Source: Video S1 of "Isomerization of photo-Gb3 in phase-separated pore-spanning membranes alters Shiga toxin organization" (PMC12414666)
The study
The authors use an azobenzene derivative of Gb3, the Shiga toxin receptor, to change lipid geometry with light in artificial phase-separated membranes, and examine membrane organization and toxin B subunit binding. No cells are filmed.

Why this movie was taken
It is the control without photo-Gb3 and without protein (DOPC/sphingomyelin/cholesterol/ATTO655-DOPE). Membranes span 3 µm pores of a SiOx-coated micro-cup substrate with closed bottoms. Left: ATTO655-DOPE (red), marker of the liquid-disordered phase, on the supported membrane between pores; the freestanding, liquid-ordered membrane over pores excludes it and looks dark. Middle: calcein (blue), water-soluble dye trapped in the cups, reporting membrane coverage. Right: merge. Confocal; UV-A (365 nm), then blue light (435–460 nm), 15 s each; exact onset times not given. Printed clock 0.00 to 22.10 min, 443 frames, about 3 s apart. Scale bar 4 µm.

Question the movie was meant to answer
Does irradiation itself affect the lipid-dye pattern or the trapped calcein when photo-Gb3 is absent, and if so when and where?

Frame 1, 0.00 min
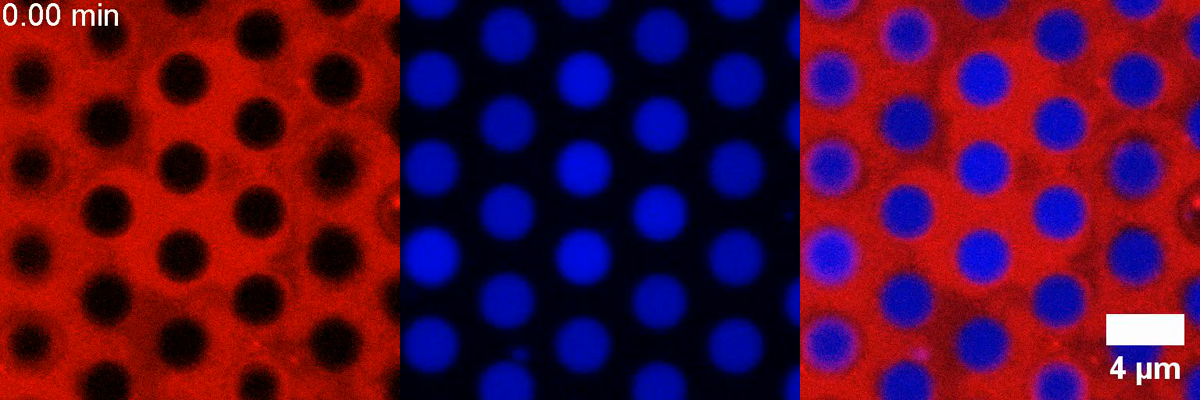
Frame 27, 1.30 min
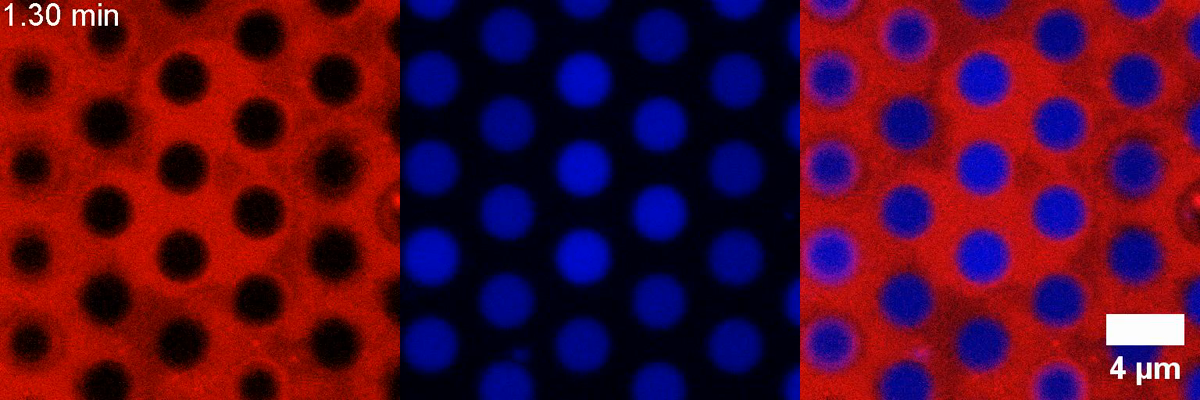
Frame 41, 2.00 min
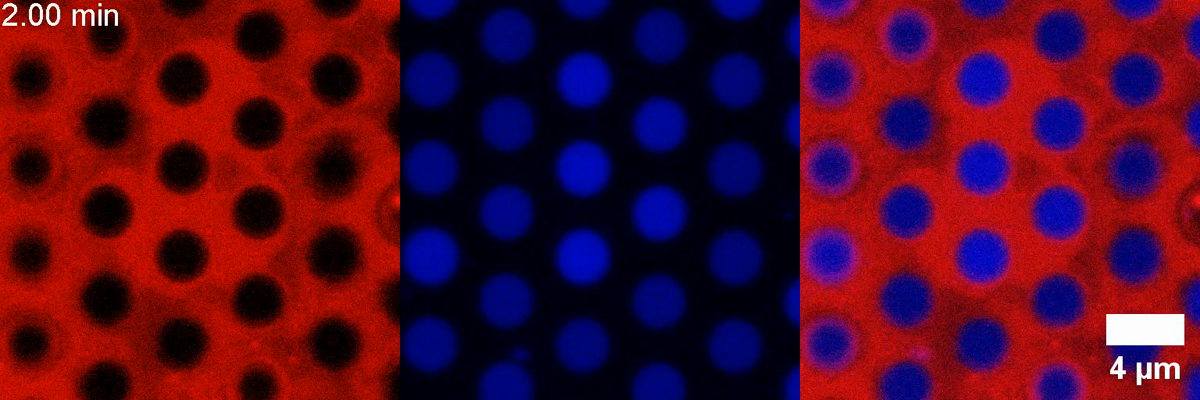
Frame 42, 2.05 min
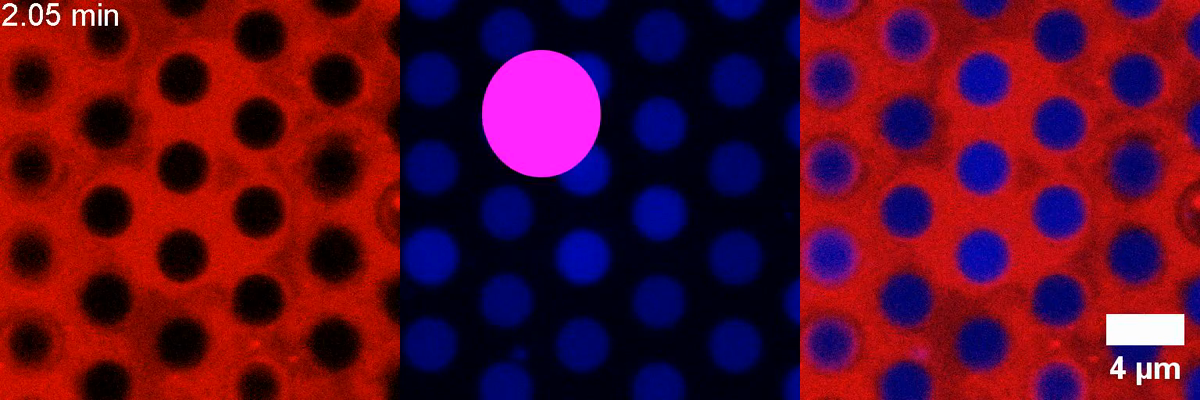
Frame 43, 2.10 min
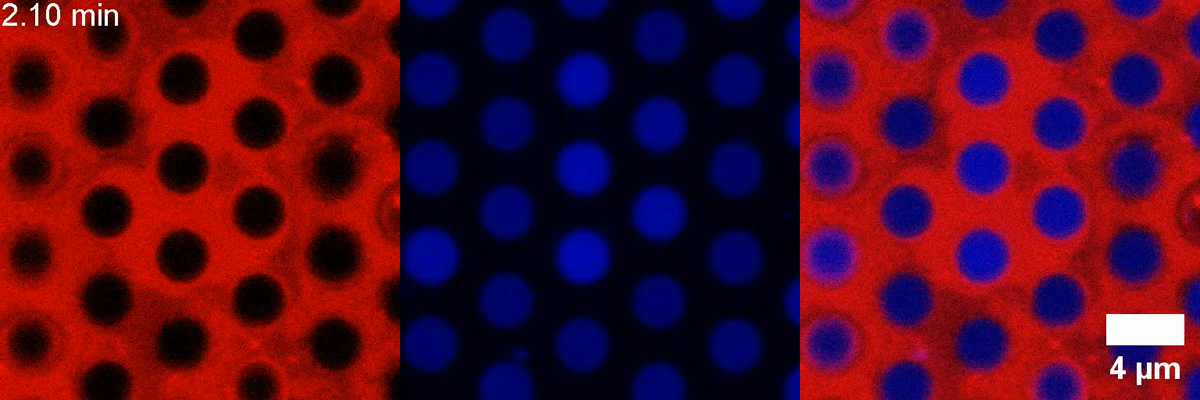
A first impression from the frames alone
A contiguous group of cups keeps its calcein longer than its neighbours. Frames: five bright central cups fade about half as fast as most other whole cups, and the difference persists to 12.05 min. The cups are contiguous, and the supported sheet above them is the brightest and most even. One equally bright cup outside the group, on the side with ringed pores, fades faster, so starting brightness alone does not predict the rate. Knowledge: pore-spanning sheets form from spread giant vesicles, so neighbouring pores can share one patch. Inference: the group may mark one patch with a tighter seal, or one that closed over more concentrated, partly self-quenched dye. If so, the loss of 'trapped' dye before the pulses is partly a property of the patch and not only of the scan dose.

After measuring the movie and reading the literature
Neighbouring cups under one patch lose dye slower
In one film of membrane-sealed micro-cups, five neighbouring cups (of 20 whole cups) beside one bright area of membrane lost their trapped dye about half as fast as thirteen others at first, and the film cannot tell slower leakage from slower bleaching.

The finding rests on one group in one field, and no available test separates leakage from bleaching. It did not repeat in either of two other calcein films, one of which shows the opposite relation to lipid brightness.

Micro-cups closed by a lipid membrane are meant to hold calcein equally, so that a change after light can be read as an effect of light. Here, 5 of 20 whole cups lose calcein at 0.16-0.21 per minute before the UV pulse, 13 at 0.33-0.37, and two lie between. The ratio is about one half for three minutes and three quarters by the end, whatever the display exponent.

The five are contiguous (5.6% by chance) and border the brightest, sharply edged lipid area. Of eight cups with at least 30% bright rim, five are slow, two intermediate and one fast; all twelve others are fast. That cut was chosen afterwards. Rim sharpness, a sign of focus or membrane height, predicts the rate about as well (-0.72 against -0.83; -0.91 against -0.83 without the left column), although three fairly sharp cups fade fast. Patch and focal height are therefore not separated. That the area is one spread vesicle is an inference; such patches are known.

The cause is untested. Border cups, only partly scanned, fade slowly, so ordinary loss includes much scan bleaching. A constant extra leak outside the group fits worse than scaled bleaching, and, if it ran since rinsing, should have emptied those cups. Against a simple bleaching account, the UV flood removes 0.19-0.29 log units in the slow cups where a smooth fit to the others predicts 0.20 and half would be 0.10. Imaging-driven, patch-dependent loss would fit; so would a focus, oxygen or light-path difference affecting only the scan. Self-quenching is unlikely: loading was 100 uM, an equally bright cup outside fades at 0.30, and near matched brightness all five stay at half the fast rate.

All main and supplementary figures were opened. The paper shows regional dye trapping (S1, S5), this field (S2) and an averaged decay with a wide band (S4A), but no rate per cup. What remains new is a contiguous slow group among cups that all hold dye. The observation stands; the tighter-seal reading is partly supported, the quenching reading is not. Varying the scan interval across several patch borders, with a z-stack, would decide.

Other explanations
1. Local difference in scan bleaching (focus or height, oxygen, light path), ~40%. For: loss rises with scanned fraction in non-patch cups (0.25 f + 0.10), dose scaling beats constant leak, rim sharpness correlates -0.72 (-0.91 without the left column). Against: equal UV drop; three fairly sharp cups fade fast. UV flood and 488 nm scan need not bleach alike, so this is not excluded. The optical cone makes scanned fraction approximate.
2. Chance grouping within one field, ~10%: contiguity alone occurs in 5.6% of draws.
3. Self-quenched, concentrated dye, <5%: 100 uM loading is low for calcein self-quenching (established knowledge); the left cup is as bright but fades at 0.30; at or near matched brightness after UV all five slow cups fade at 0.11-0.13 against 0.22-0.24 for fast cups in the same window and 0.34 for fast cups at their own start. Prior exposure differs, so the match is not perfect.
4. Unrecorded earlier scanning: ~2.6 min would explain the brightness difference (inference from 0.47 and 0.18), but not the rate; slow border cups are not bright at the start.
5. Display response: rejected for the ratio. 6. Smooth illumination profile: linear field predicts 0.35, observed 0.16-0.21.

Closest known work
Nearest, opened: PMC12414666, the source. Same: regional all-or-none trapping (S1, S5), averaged decay with spread (S4A), uneven lipid brightness. New here: among cups that all hold dye, 5 of 20 in one field fade slowly as a contiguous group beside one bright lipid area.
PMC8071798, passages opened: a spread giant vesicle gives a patch of its own area; returned passages contain no dye retention per patch.
PMC11348069, passages opened: calcein leakage from phase-separated giant vesicles, laser exposure limited to avoid bleaching; no cups or patches.
Not opened: PMC4499801, PMC8323123 (light plus photosensitiser makes transient pores), PMC6271172 (bleaching kinetics).

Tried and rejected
Raw grey slopes replaced by linearised slopes. Border-cup centres in checks were wrong; refitted on the lattice. Constant leak as the only extra term fits worst. The matched-brightness value for cup 11 in a check (0.525) crossed the UV frame; redone in a check (0.131). A check stopped before its last comparison; rerun in a check. Rim sharpness was added as a confound and weakened the patch reading; mmc4 brightness correlation has the opposite sign. Signal after the blue pulse not used (near floor). Empty cups at the border excluded: one in the main film, two in mmc4. Ten searches found no patchwise retention report; they match titles and abstracts only.

